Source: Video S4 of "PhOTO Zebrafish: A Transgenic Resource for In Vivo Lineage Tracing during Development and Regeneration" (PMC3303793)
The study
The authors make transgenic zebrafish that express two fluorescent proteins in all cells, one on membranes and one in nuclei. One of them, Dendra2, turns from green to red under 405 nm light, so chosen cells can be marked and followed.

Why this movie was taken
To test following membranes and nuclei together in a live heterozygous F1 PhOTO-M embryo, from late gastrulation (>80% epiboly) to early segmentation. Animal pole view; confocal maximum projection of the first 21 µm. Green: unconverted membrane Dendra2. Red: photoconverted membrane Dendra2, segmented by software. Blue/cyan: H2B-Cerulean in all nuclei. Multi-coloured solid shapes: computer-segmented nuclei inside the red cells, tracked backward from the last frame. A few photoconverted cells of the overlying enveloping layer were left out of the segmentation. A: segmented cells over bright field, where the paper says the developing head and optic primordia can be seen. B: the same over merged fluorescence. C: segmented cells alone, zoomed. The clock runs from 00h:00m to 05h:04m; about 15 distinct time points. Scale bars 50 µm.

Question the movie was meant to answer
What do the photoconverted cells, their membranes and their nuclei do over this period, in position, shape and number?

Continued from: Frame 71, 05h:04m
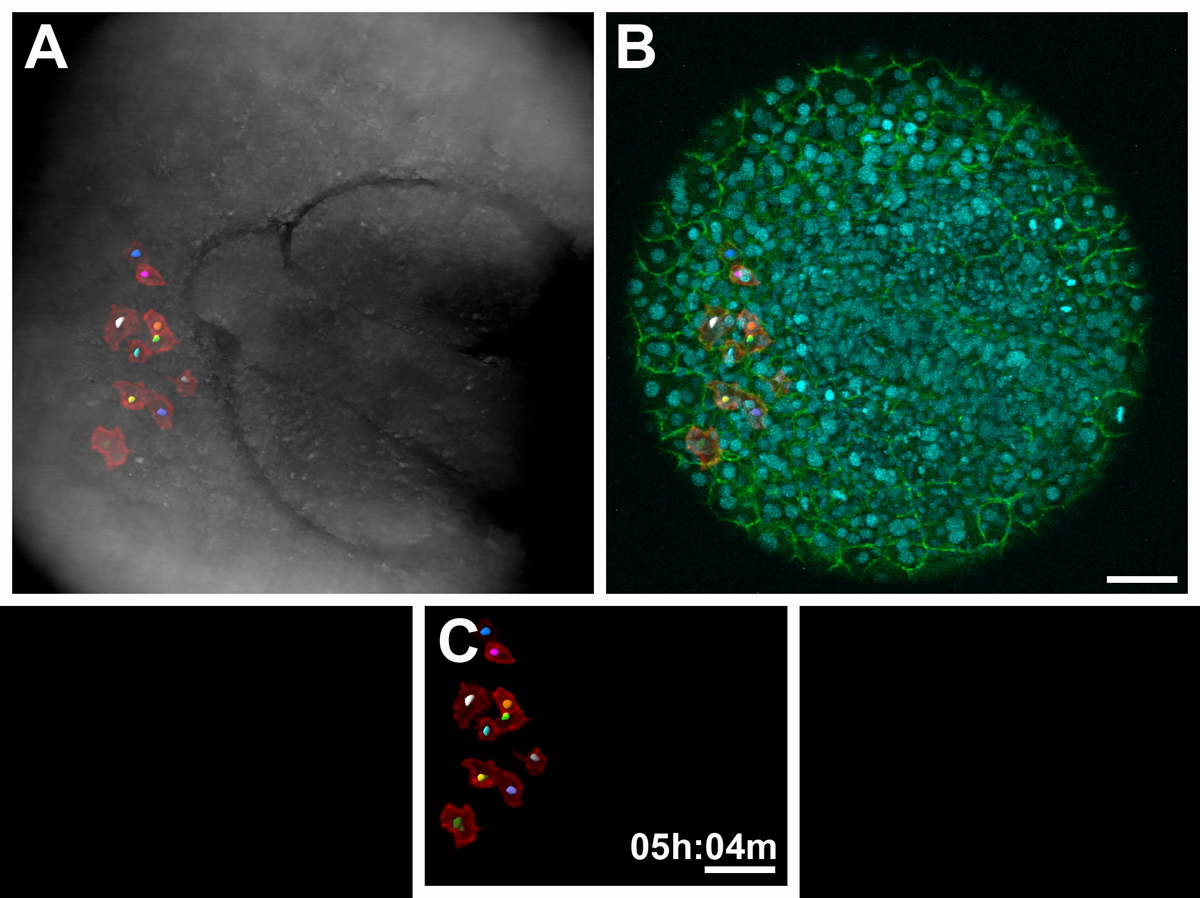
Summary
Between late gastrulation and early segmentation, the deep cells of the future head advance across the animal pole, sliding beneath a nearly stationary enveloping layer. They carry a compact neighbourhood, marked by converted membrane Dendra2, about 175 µm in five hours, at an uneven pace. Until 01h:27m the neighbours stay together and only loosen. By 02h:10m one cell trails away. By 02h:54m the others have intercalated into a narrow file across the front of the emerging head. From 03h:37m the file breaks up. By 05h:04m its cells lie in small clusters over about 135 µm, with unmarked cells probably between them.

Meanwhile, bright-field relief progresses from a curved border at 01h:27m to grooves at 02h:54m, then to a blunt brain front with flanking lobes, probably optic primordia, at 05h:04m. The marked cells stay within a crescent of closely packed deep-cell membranes that moves forward with them and ends just ahead of that front. Their final position and broad outlines fit non-neural ectoderm, which could include the preplacodal band that surrounds the anterior neural plate (PMC2944784); no fate marker confirms this.

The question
The movie answers this partly. Position is clear: a 30 µm patch at 00h:00m becomes a dispersed band by 05h:04m, and the 02h:54m and 03h:37m frames show neighbours rearranging and separating. Membrane shape is fairly clear, going from a compact patch through polygonal (01h:27m) and spiky (02h:54m) outlines to broader, angular cells, although projection hides cell height. Nuclear shape is not answered, because the solid shapes fill only part of each H2B-Cerulean nucleus and their slimming or lobing need not be real.

Number is uncertain. Segmented nuclei rise from six to eleven at 03h:59m and 04h:21m and end at ten. Two additions are probably divisions; the others could be cells entering the imaged depth. One nucleus drops out at 04h:43m and returns, so single counts can miss a cell. No mitosis can be assigned to a marked cell, and the straggler's fate is unknown.

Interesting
Probable sisters need not stay together. The first pair separates to about 38 µm by 05h:04m, and each takes new marked neighbours, while the second stays about 25 µm apart. Clonal relatives may therefore mix in this tissue. I am moderately confident, because both divisions were missed; imaging every two minutes with single-cell photoconversion would test it.

The marked cells spread along the brain's front edge while travelling with the whole crescent, so tissue-wide flow accounts for much of their advance. What spreads them apart is a guess: the advancing brain may push or stretch them, unmarked cells may wedge between them, or they may crawl, as the spiky outlines hint. Ablating brain tissue behind them, or blocking protrusions in marked cells only, would separate these options, and epidermal and placodal markers would establish fate.

The enveloping layer barely takes part. Its junctions shift less than about 10 µm overall, and its borders still cross the brain at 05h:04m, although dense nuclei make them hard to see in the merged view. How the deep cells gain traction under a still cover is not shown; imaging both layers in separate optical sections while weakening their adhesion would test whether the cover serves as a substrate or merely as a lid.

